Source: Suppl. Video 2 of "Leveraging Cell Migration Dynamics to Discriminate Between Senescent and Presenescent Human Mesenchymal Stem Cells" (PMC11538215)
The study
The authors culture human dermal fibroblasts and mesenchymal stem cells to different passages, let them move in collagen I-coated PDMS microchannels, and compare migration, shape, proliferation and senescence markers between cells.

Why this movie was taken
It is an example of how single cells are scored in the assay. Unlabelled passage 15 human dermal fibroblasts (GM05565) are in the asymmetric device; no drug or applied flow is mentioned. Image is greyscale transmitted light, with no fluorescent marker. One Y-shaped unit is shown: a feeder channel (20 µm wide) leads to a bifurcation with a wider left branch (10 µm) and a narrower right branch (3 µm), all 10 µm high. The Y-channels connect two parallel channels, seeding and collection, not labelled in the frames. One image every 30 min; printed clock 00:00 to 11:30 (h:min). Scale bar 50 µm.

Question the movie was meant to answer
Where do the cells go over time relative to the feeder channel, the bifurcation and the branches?

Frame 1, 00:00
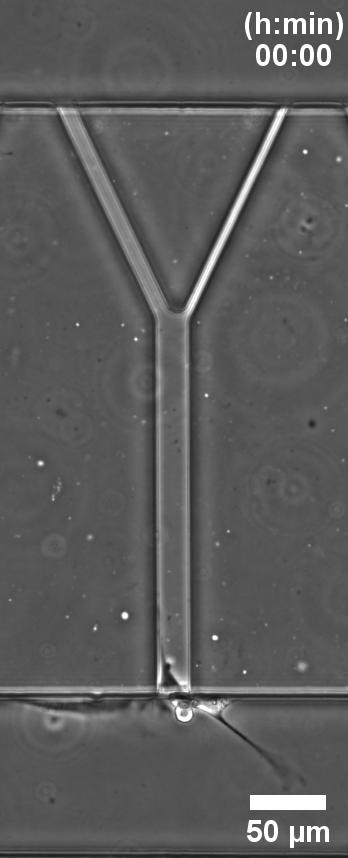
A dermal fibroblast crawls by pushing out an actin-rich front, gripping collagen I through integrins, and pulling its body and nucleus forward with actomyosin while the rear lets go. In this device, collagen-coated PDMS walls confine that cycle to a 20 µm feeder, which ends at a choice between a 10 µm and a 3 µm branch. The 3 µm branch is narrower than a typical fibroblast nucleus; in cancer cells, nuclear stiffness limits passage through constricting pores [PMC6015082]. The cells here are at passage 15, and the study asks how culture age alters migration and shape; one unlabelled cell cannot reveal senescence by itself.

At the start, fibroblast material is gathered at the feeder mouth. Thick cytoplasm reaches roughly 20 µm inside, and a very thin leading strand already runs on along one wall to about 55 to 60 µm, so the front is exploring well ahead of the body. Outside, a long, thin process stretches back across the parallel channel, probably the seeding side, and a flattened cell lies along its wall. The process and the protrusion may belong to one cell that is entering, but the crowded mouth hides their connection. The small, round, refractile body there could be a loosely attached cell, a bleb or a dying fragment. The rest of the feeder, the bifurcation and both branches hold no visible cell.

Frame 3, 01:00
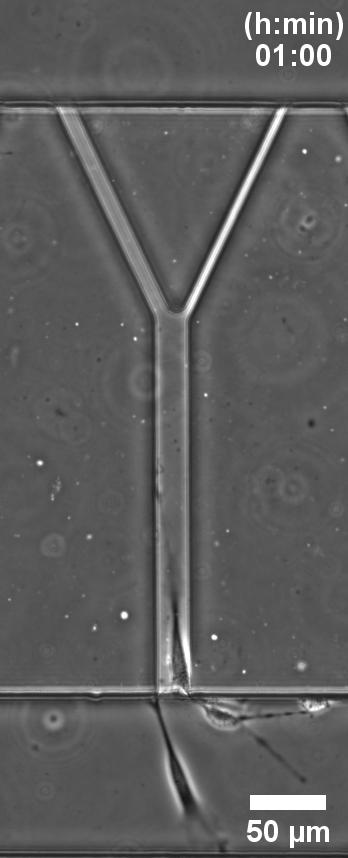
One fibroblast is committing to the feeder, throwing its front far ahead of its body. By 00:30 the wall-hugging protrusion had thickened but its tip had reached only about 70 µm; by 01:00 a faint strand crosses from the body to small, ruffled contacts on the same wall about 130 to 150 µm inside. Behind it, thicker, granular cytoplasm filled the first 20 to 60 µm and the body and rear swung to the opposite wall. This sequence fits a thin, actin-driven feeler gripping the collagen first, then contractile pulling of the body toward that grip, though the nucleus cannot be identified. The rear still tapers to the mouth's corner.

Outside, a second fibroblast, probably the one flattened along the wall, moved away from it, becoming a spindle tethered to the mouth's other corner by a thin process and reaching toward the far wall. A third, flattened cell slid along the entrance wall, away from the mouth. Nearness to the opening therefore did not ensure entry.

The round body is gone by 01:00, perhaps spread into the lens-shaped cell beside the mouth. The long process now appears to lead to that cell, weakening my earlier suggestion that it belongs to the entering one. It has thinned and beaded while its far end held, as a retracting, still-anchored tail would.

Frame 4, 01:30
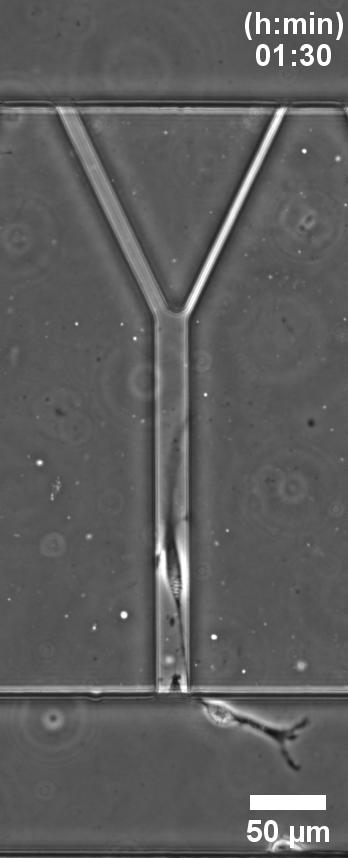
The leading fibroblast is now fully inside the feeder and moving as a stretched spindle. Its thick body has advanced from just inside the mouth to roughly 55 to 110 µm in. A faint front reaches perhaps 150 to 180 µm, still short of the bifurcation, while a thin tail runs back along one wall to the mouth corner. Rear adhesions are therefore probably still holding while contraction hauls the body, and likely the nucleus, forward. A move this large in 30 min is fast for a fibroblast. The tail, held at the same corner as before, supports this being the same cell. Transverse bands in the body may be folded membrane, but this is a guess.

The second fibroblast has left its place outside. The dark material at the mouth could be its protrusion or a remnant, and the bright cell edge at the opposite wall is another candidate.

The lens-shaped cell now bears a thick, forked process, which weakens my retracting-tail reading: it may be exploring away from the feeder.

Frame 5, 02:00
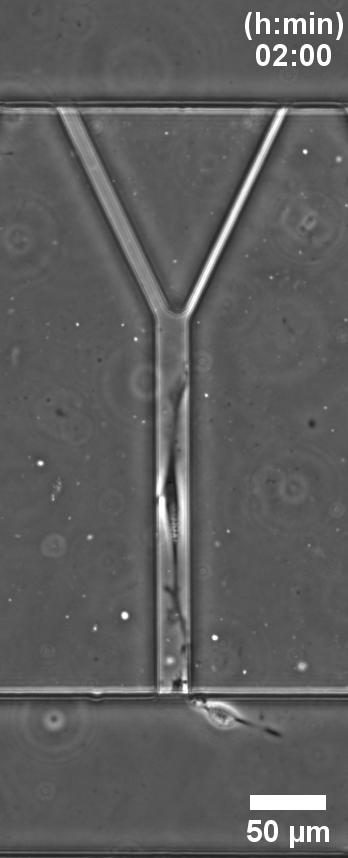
The leading fibroblast keeps crawling toward the bifurcation, its front and body advancing together. The thick body moved about 40 µm in 30 min, to roughly 100 to 155 µm inside. The leading process reaches about 200 to 215 µm along the narrow-branch side, still some 30 to 40 µm short of the junction. That wall contact does not yet amount to a branch choice. Near-matched advance suggests that contraction is keeping pace with protrusion, and that the 20 µm feeder offers little resistance to the nucleus. The transverse bands travelled with the body, so they belong to the cell rather than the wall.

The trailing process is now kinked and forked, and its clearest part ends about 20 to 25 µm inside the mouth. Rear adhesions are probably releasing unevenly, though dark fragments at the mouth could be left-behind membrane or another cell.

Outside, the lens-shaped cell lost its fork and kept a shorter, thin process, which fits failed exploration or, again, tail retraction.

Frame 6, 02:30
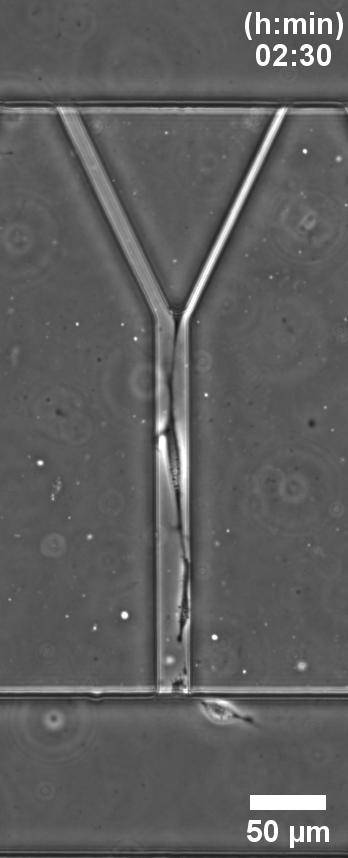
The leading fibroblast has reached the choice point: its thin front now touches the wedge between the two branches, about 250 µm from the mouth. Neither branch visibly contains a process, so the cell is contacting the junction but has not yet chosen. Front and body each advanced about 40 µm, the same pace as before, so the protrusion is probably still anchored well enough for contraction to pull the cell along.

The tail is following too. Its small side spur moved forward by about the same distance as the body, and its end now lies roughly 35 µm inside the mouth, which suggests that the rear adhesions have released. The thicker stretch near that end could be gathered rear cytoplasm, though a second cell following in contact is possible. The dark fragments stayed at the mouth, favouring left-behind material or another cell over an attached rear.

Outside, the lens-shaped cell shortened its process again, supporting retraction.

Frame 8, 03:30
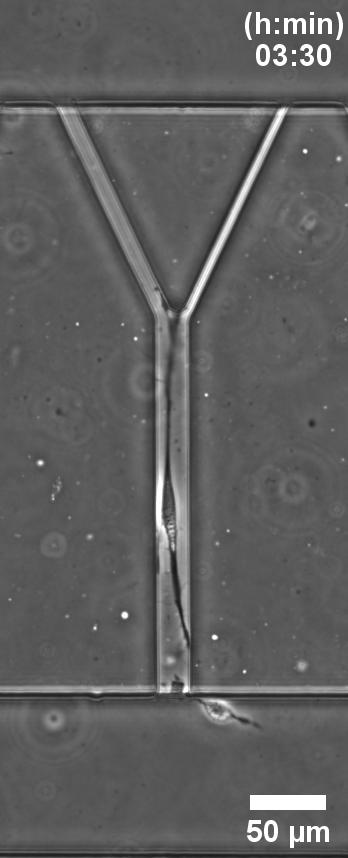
The leading fibroblast has stopped advancing as a unit. Its front is sampling the wide branch while its body slips backward. By 03:00 the rear tail had pulled in about 40 µm, the body had broadened and dropped about 25 µm toward the mouth, and the front stem looked kinked and thick, as if slack. The thick rear stretch vanished with that retraction, so it was probably this cell's own cytoplasm rather than a second follower. A faint process already ran about 13 µm into the 10 µm branch.

By 03:30 the fibroblast had sent a smooth, straight process about 45 µm back along the same wall, and the body had slid roughly another 20 µm with it. The front held at the junction, and its wide-branch process became more distinct but reached only about 15 µm; the 3 µm branch shows no process. Two opposed protrusions probably now compete for the body, with rear adhesions pulling harder than the front. Confinement of the nucleus cannot explain the setback, because the body never reached a branch.

The lens-shaped cell outside barely changed.

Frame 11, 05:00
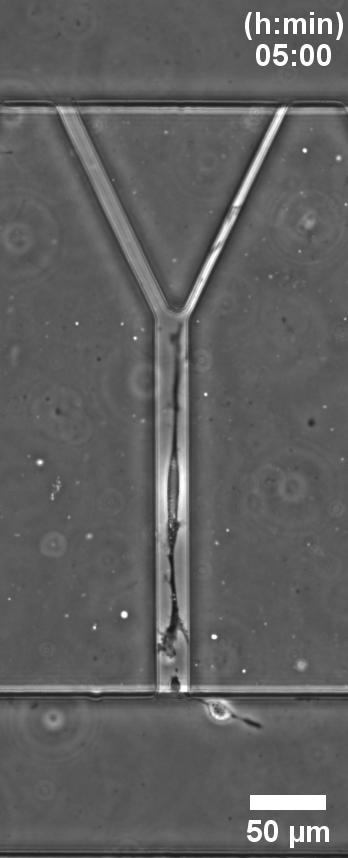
The fibroblast has switched its exploration from the 10 µm branch to the 3 µm branch, and its body is edging forward again. By 04:00 the short wide-branch process is gone, and altered contrast at the narrow-branch entrance suggests a new process. This change moves steadily outward to about 75 µm in by 05:00, favouring extension from the junction over entry from the far end. Thin protrusions probably pass easily where a nucleus would have to deform, so this is branch sampling, not cell entry.

The rear process instead grew to the mouth by 04:00, while a second, wall-side process formed and then disappeared. By 05:00 the rear ends in a frayed fan some 25 to 45 µm inside, fitting retraction with continued membrane activity. After holding until 04:00, the body has narrowed and regained roughly 10 to 15 µm, making the earlier rearward pull a temporary setback. The forward process is probably gaining traction, but the front-rear contest is unresolved.

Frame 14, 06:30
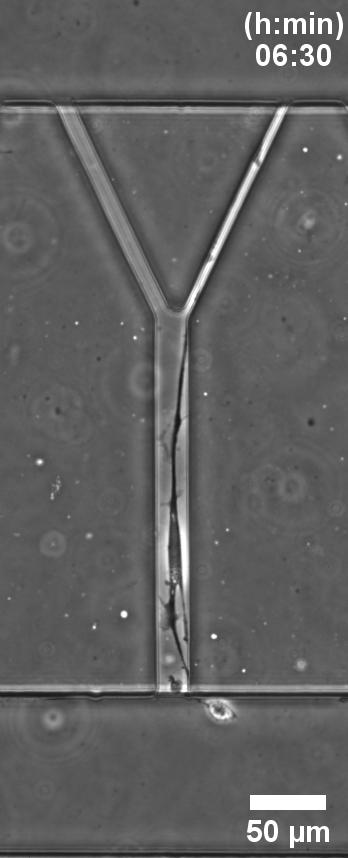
The fibroblast is being pulled both ways and its body is losing ground, even as its front probes deeper into the 3 µm branch. The body slid about 20 µm toward the mouth by 05:30, then roughly 10 µm per half hour, and now lies about 70 to 120 µm inside. My guess that the forward process was gaining traction was wrong: the earlier advance was the temporary phase.

Meanwhile the narrow-branch tip reached about 120 µm in by 06:00, then slipped back slightly. Its stem now runs taut along the narrow-branch wall into that entrance, strengthening the case that it belongs to this cell. A thicker node on the stem also moved rearward, so forward adhesions probably hold the tip without holding the body.

Behind, a spur present at 05:30 lengthened into a second rear process, while the main one reached the mouth by 06:00 and then shifted walls. These new grips probably win the contest well before the nucleus meets the constriction.

Outside, the lens-shaped cell has withdrawn its long process and become more compact.

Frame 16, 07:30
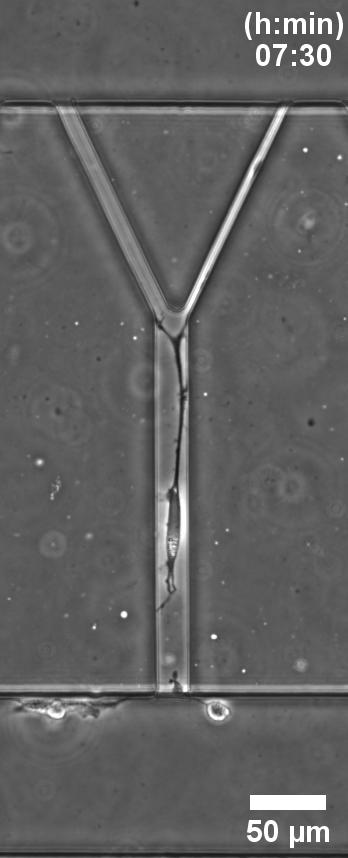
The fibroblast is winning ground forward again because its rear has let go, so my guess that the rear grips would prevail did not hold. One of the two rear processes was gone by 07:00, while the other still stretched to the mouth. By 07:30 that one had recoiled to a ragged, looped end about 55 to 65 µm inside. The body advanced roughly 10 µm per half hour, starting before this release, so forward traction was probably already rising.

The front also gained a second foothold. A side arm touched the opposite wall about 45 µm short of the junction by 07:00. By 07:30 the stem forked just below the junction, one arm at the wide-branch entrance and the other toward the narrow branch, where a faint tip persists. The cell is probably sampling both branches at once.

The dark mouth material stayed behind, so it was not anchoring this tail. Outside, the lens-shaped cell rounded up, and a new cell crawled along the wall, extending a process toward the mouth.

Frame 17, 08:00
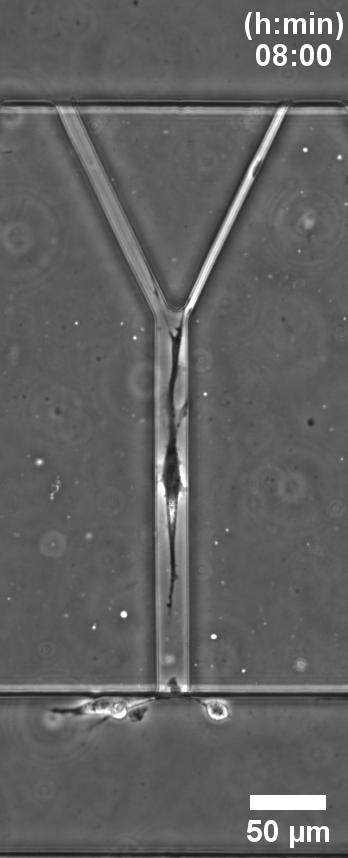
The fibroblast is now hauling its body quickly toward the junction while its front probes both branches. The body advanced roughly 25 to 30 µm in 30 min, about three times its recent pace, and now lies about 110 to 165 µm inside, wider in the middle and touching or nearly touching both walls. The tail tip stayed about 55 µm in while its loop straightened into one taut strand, so forward traction is probably drawing out the slack against a weak remaining rear grip. The front stem thickened, as if cytoplasm were moving into it, but its thick end stays just short of the junction.

From that end one thin arm passes about 14 µm into the 10 µm branch, having left the outer wall it touched before, and another reaches the first 10 µm or so of the 3 µm branch. The cell has therefore carried its double sampling past the junction without choosing. A small body persists about 100 µm up the narrow branch with no clear link to the stem; it may be joined by a very thin process or be a detached remnant.

Outside, the new cell moved about 40 µm along the wall, shortening behind a thin process at the mouth corner and carrying a round body with it. The dark mouth material became more compact, so it may be living cell edge rather than debris.

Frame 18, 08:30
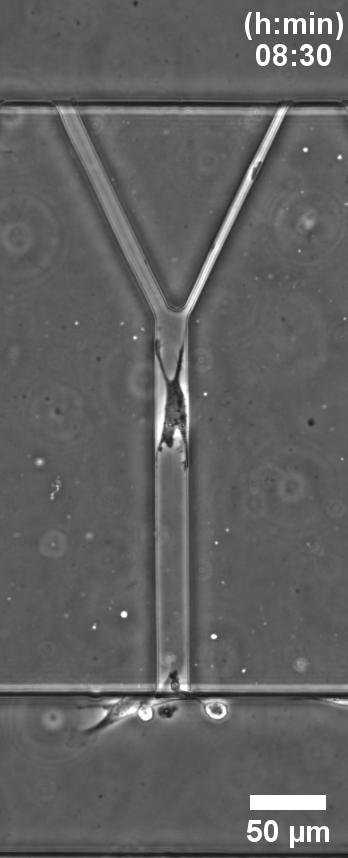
The fibroblast's rear has let go, and the cell has recoiled into a short, broad form beneath the junction. Its tail end jumped from about 55 to 145-160 µm inside the feeder while the body advanced roughly 45 µm, its fastest advance since reaching the junction, to about 160-205 µm. The front did not extend: it withdrew from both branches, and its two arms now run taut along the two feeder walls, one ending about 18 µm short of the junction and the other tapering closer to it. The body's jump is therefore probably stored actomyosin tension released against remaining front grips, rather than new protrusion. The ragged rear, with a short prong at each wall, fits uneven detachment.

Neither branch now holds a connected process, so earlier sampling has not committed the cell. The small body in the 3 µm branch barely moved while the front pulled out, favouring a detached remnant over a thin, living process.

At the mouth, dark material now reaches about 12 µm inside, as the newcomer outside moves closer; it may be that cell's first protrusion. A further flattened cell has appeared along the entrance wall on the other side of the mouth.

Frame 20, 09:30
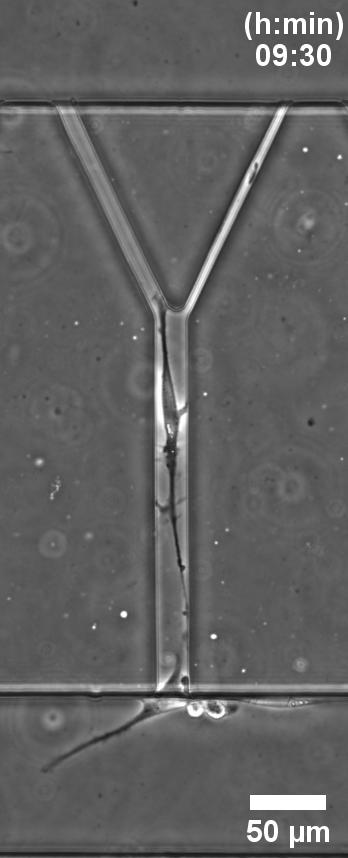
The fibroblast has re-extended at both ends, turning the short, recoiled form back into a long bipolar spindle. By 09:00 its paired front arms had given way to one process passing the junction and reaching about 20-25 µm into the 10 µm branch. A new rear process had meanwhile grown from about 150 back to roughly 90 µm inside the feeder, ending in a thin fan like a small lamellipodium. Rear release therefore did not lock in front-rear polarity; actin-driven protrusion probably restarted at both poles.

By 09:30 the rear was gaining: its thick process lies about 80 µm in, a thinner strand continues along the wall to perhaps 30-50 µm, and short spurs touch both walls. The front withdrew to about 10 µm into the wide branch. The body still held its place, although its dark granular cytoplasm spread rearward, so the contest was not yet settled. The wide branch is again being sampled, not entered.

The narrow-branch body hardly shifts, supporting a remnant. Outside, the newcomer edged toward the mouth with its round companion while lengthening a process the opposite way. A thin sheet with a curved edge now spreads about 25 µm into the feeder from the mouth, probably the newcomer's lamella, so it is testing entry while its body stays outside. The flattened cell on the other side crept along the wall toward the mouth.

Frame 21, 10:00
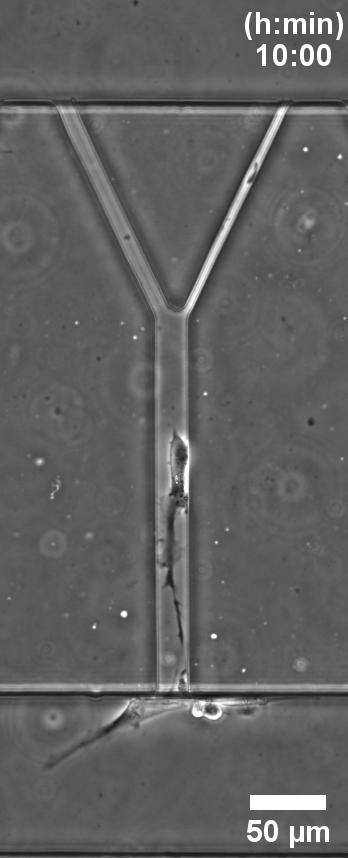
The fibroblast's front has released, and the cell is backing away from the junction toward the mouth. In one interval the front collapsed by roughly 90 µm, from about 10 µm inside the wide branch to a blunt end about 170 µm inside the feeder. The body slid back about 30 µm behind its granular cluster, which lies on the mouth side and so goes first. This mirrors the earlier rear release: stored actomyosin tension probably recoiled the cell toward the end that still gripped. The rear stayed stretched, with a thick process to about 70 µm and a strand to roughly 30 µm inside, so it is now the likely leading end. This supports the earlier reading that the rear was gaining.

The last link to the wide branch is gone, so that visit was sampling. The body retreated from within the wide feeder, so nuclear confinement in a branch did not turn it back.

Outside, the newcomer's bulk appears to have shifted into its oblique process, and its sheet inside the mouth has faded, making entry less likely for now. The flattened cell creeping along the wall from the other side has reached the round bodies beside the mouth.

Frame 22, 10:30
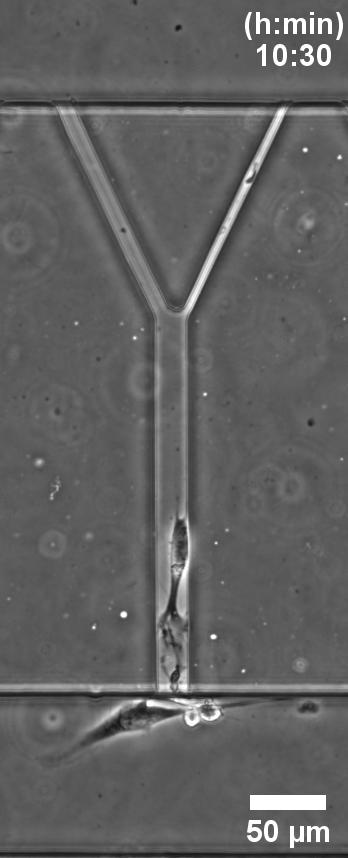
The fibroblast has reversed its polarity: the former rear now leads, and the body is following it toward the mouth. The body's blunt trailing end dropped from about 170 to 112 µm inside, its largest rearward step so far, while the tight stalk ahead of it flares at about 50 µm into a ragged sheet touching both walls. Last interval's strand has given way to this broader front, so the move is probably more than passive recoil: actin-driven spreading on collagen seems to give contraction a wide new grip. The smooth trailing end keeps no long process toward the junction.

Thin, folded material runs from the sheet almost to the mouth, where the dark mass has shifted from the wall to mid-channel. The sheet may have caught it, or another cell's edge may be meeting it there.

Outside, the flattened cell that has been creeping along the wall since 08:30 has reached the mouth itself, so the retreating fibroblast is heading toward a neighbour. The newcomer has thickened again close to the opening, so my reading that it was leaving was premature. A fine process now also runs along the wall beyond its round companions, probably the newcomer's, since it lines up with its tapered end.

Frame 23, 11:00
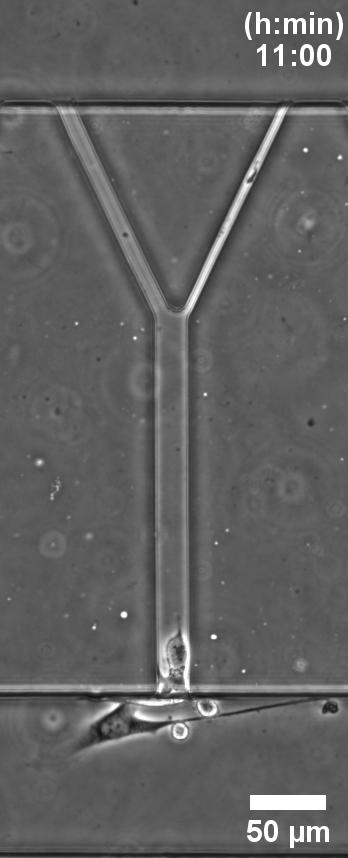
The fibroblast has let go of the deep feeder and pulled almost its whole length down to the mouth. Its trailing end dropped from about 112 to 40 µm inside, a new largest step, leaving only a thin retraction fibre behind. The body and the granular zone ahead of it moved about 70 µm in the same order, so the cell was hauled as a unit. The ragged sheet and stalk have shortened into a compact form between body and mouth, supporting my view that this spread front gave actomyosin its grip. The dark mouth mass is no longer distinct, perhaps merged with or covered by the cell. Exit is not yet visible.

Outside, the flattened wall cell now lies right across the mouth and is still sliding past it, so the retreating fibroblast is not being met by a cell trying to enter there. The newcomer now clearly owns the fine process: one taut strand runs from it past the round bodies toward a dark body over 100 µm away. Its bulk shifted roughly 15 to 20 µm away from the mouth and the round bodies separated, so it is probably being stretched along the seeding side rather than entering. Its nucleus is plain, with dark nucleoli.

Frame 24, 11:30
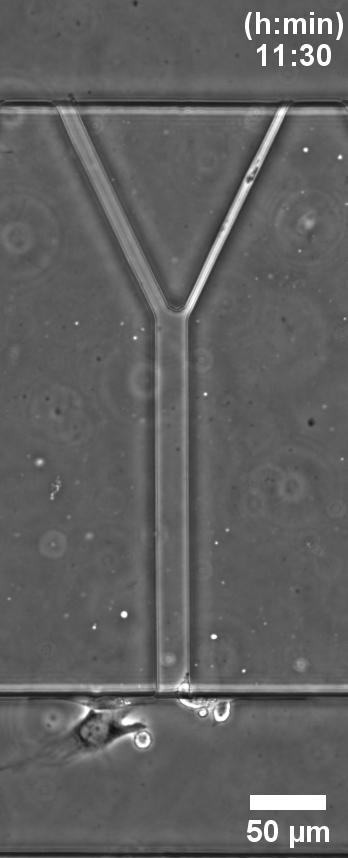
The fibroblast has left the feeder, completing a round trip without its body entering either branch. Only a small, bright tail with a dark tip remains about 10 µm inside, on one corner of the mouth. It joins granular, bright-edged material along the outer wall, probably the cell turning the corner and bunching up as its last grip releases. The flattened, granular cell beyond the opposite corner is not this cell: it is the one that has been sliding along the entrance wall and has now passed the mouth. Reversed polarity and contraction therefore carried the fibroblast out, and the wide feeder was not what stopped it.

Outside, the newcomer's taut strand has released: its process is now a short, blunt stub, and a round body moved about 25 µm with it, so that one is probably attached. The newcomer's bulk, with its nucleus, shifted a further 10 to 15 µm from the mouth, supporting migration along the seeding side. The remnant in the 3 µm branch stayed almost where it was and now looks broken into pieces, so it was not a living link to this cell.

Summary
A fibroblast crawls by extending actin-driven processes, gripping collagen through integrins and contracting with actomyosin. In this movie, either end could win. A thin strand already explored the feeder at 00:00; by 01:00 it gripped a wall about 150 µm in, and the body followed as a spindle until the front touched the junction at 02:30. The cell then held opposed processes for hours: a short one in the 10 µm branch (03:00-03:30), then one probably reaching about 120 µm into the 3 µm branch (06:00), while rear processes pulled its body back toward the mouth. Rear release began by 07:30. At 08:00 thin arms entered both branches, but by 08:30 both had withdrawn and the cell had recoiled forward, its body at about 160-205 µm. It re-extended at both ends by 09:00, reaching 20-25 µm into the wide branch. At 10:00 its front released instead. The former rear led, spread into a ragged sheet (10:30), and the cell had left all but a small tail behind by 11:30. Adhesion and traction, inferred from shape and motion, probably governed these switches.

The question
The tracked fibroblast went from the mouth up the feeder to the bifurcation, probed both branches and returned to the seeding-side mouth; its body entered neither branch. For this one cell the movie answers the question clearly, with two limits: the link between the narrow-branch process and the cell was inferred, and the cell's final identity at the mouth is probable. Key frames are 01:30 (inside), 02:30 (front at the junction), 03:00-03:30 and 09:00-09:30 (wide branch sampled), 04:00-06:30 (narrow branch sampled), 08:00 (both), 10:00 (retreat) and 11:30 (exit). Neighbours' bodies stayed outside: one probably spread a sheet about 25 µm into the mouth (09:00-09:30) and withdrew it, and a flattened cell crept along the wall past the mouth (08:30-11:30). In the companion movie of a passage 15 fibroblast in the same device, the cell takes the wide branch and crosses by about 07:30, so the route is passable. Two single cells cannot establish a branch preference or an effect of passage, so for fibroblasts generally the answer is only partial.

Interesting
First, slow two-ended extension alternated with sudden recoil toward whichever end still held (08:30, 10:00). Fibroblasts are known for transient protrusions and abrupt tail retractions [PMC10881163], and in other cell types a model of branched cells predicts seesaw competition between protrusions [PMC12757058]. Polarity may be set by adhesion failure rather than a stable internal front. I am fairly confident of the pattern, less so of the cause. Imaging paxillin and myosin every minute, with local adhesion ablation or low-dose blebbistatin, would test it.

Second, a small body remained about 100 µm up the 3 µm branch where the process tip had been at 06:30-07:00. It drifted less than 10 µm and looked broken up by 11:30. It is probably cytoplasm shed from a broken protrusion. My confidence is good that it was detached, moderate on its origin. Membrane and nuclear dyes could confirm this.

Third, the cell turned back before its body met a narrow branch, so the decision probably preceded nuclear squeezing. I am confident of the order, but thin processes may still have sensed width. Neighbours crowded the mouth during the final retreat, yet the cell moved toward them, so contact repulsion there is an unlikely cause. Nuclear labelling, symmetric wide branches and cell-free mouths would separate these explanations.

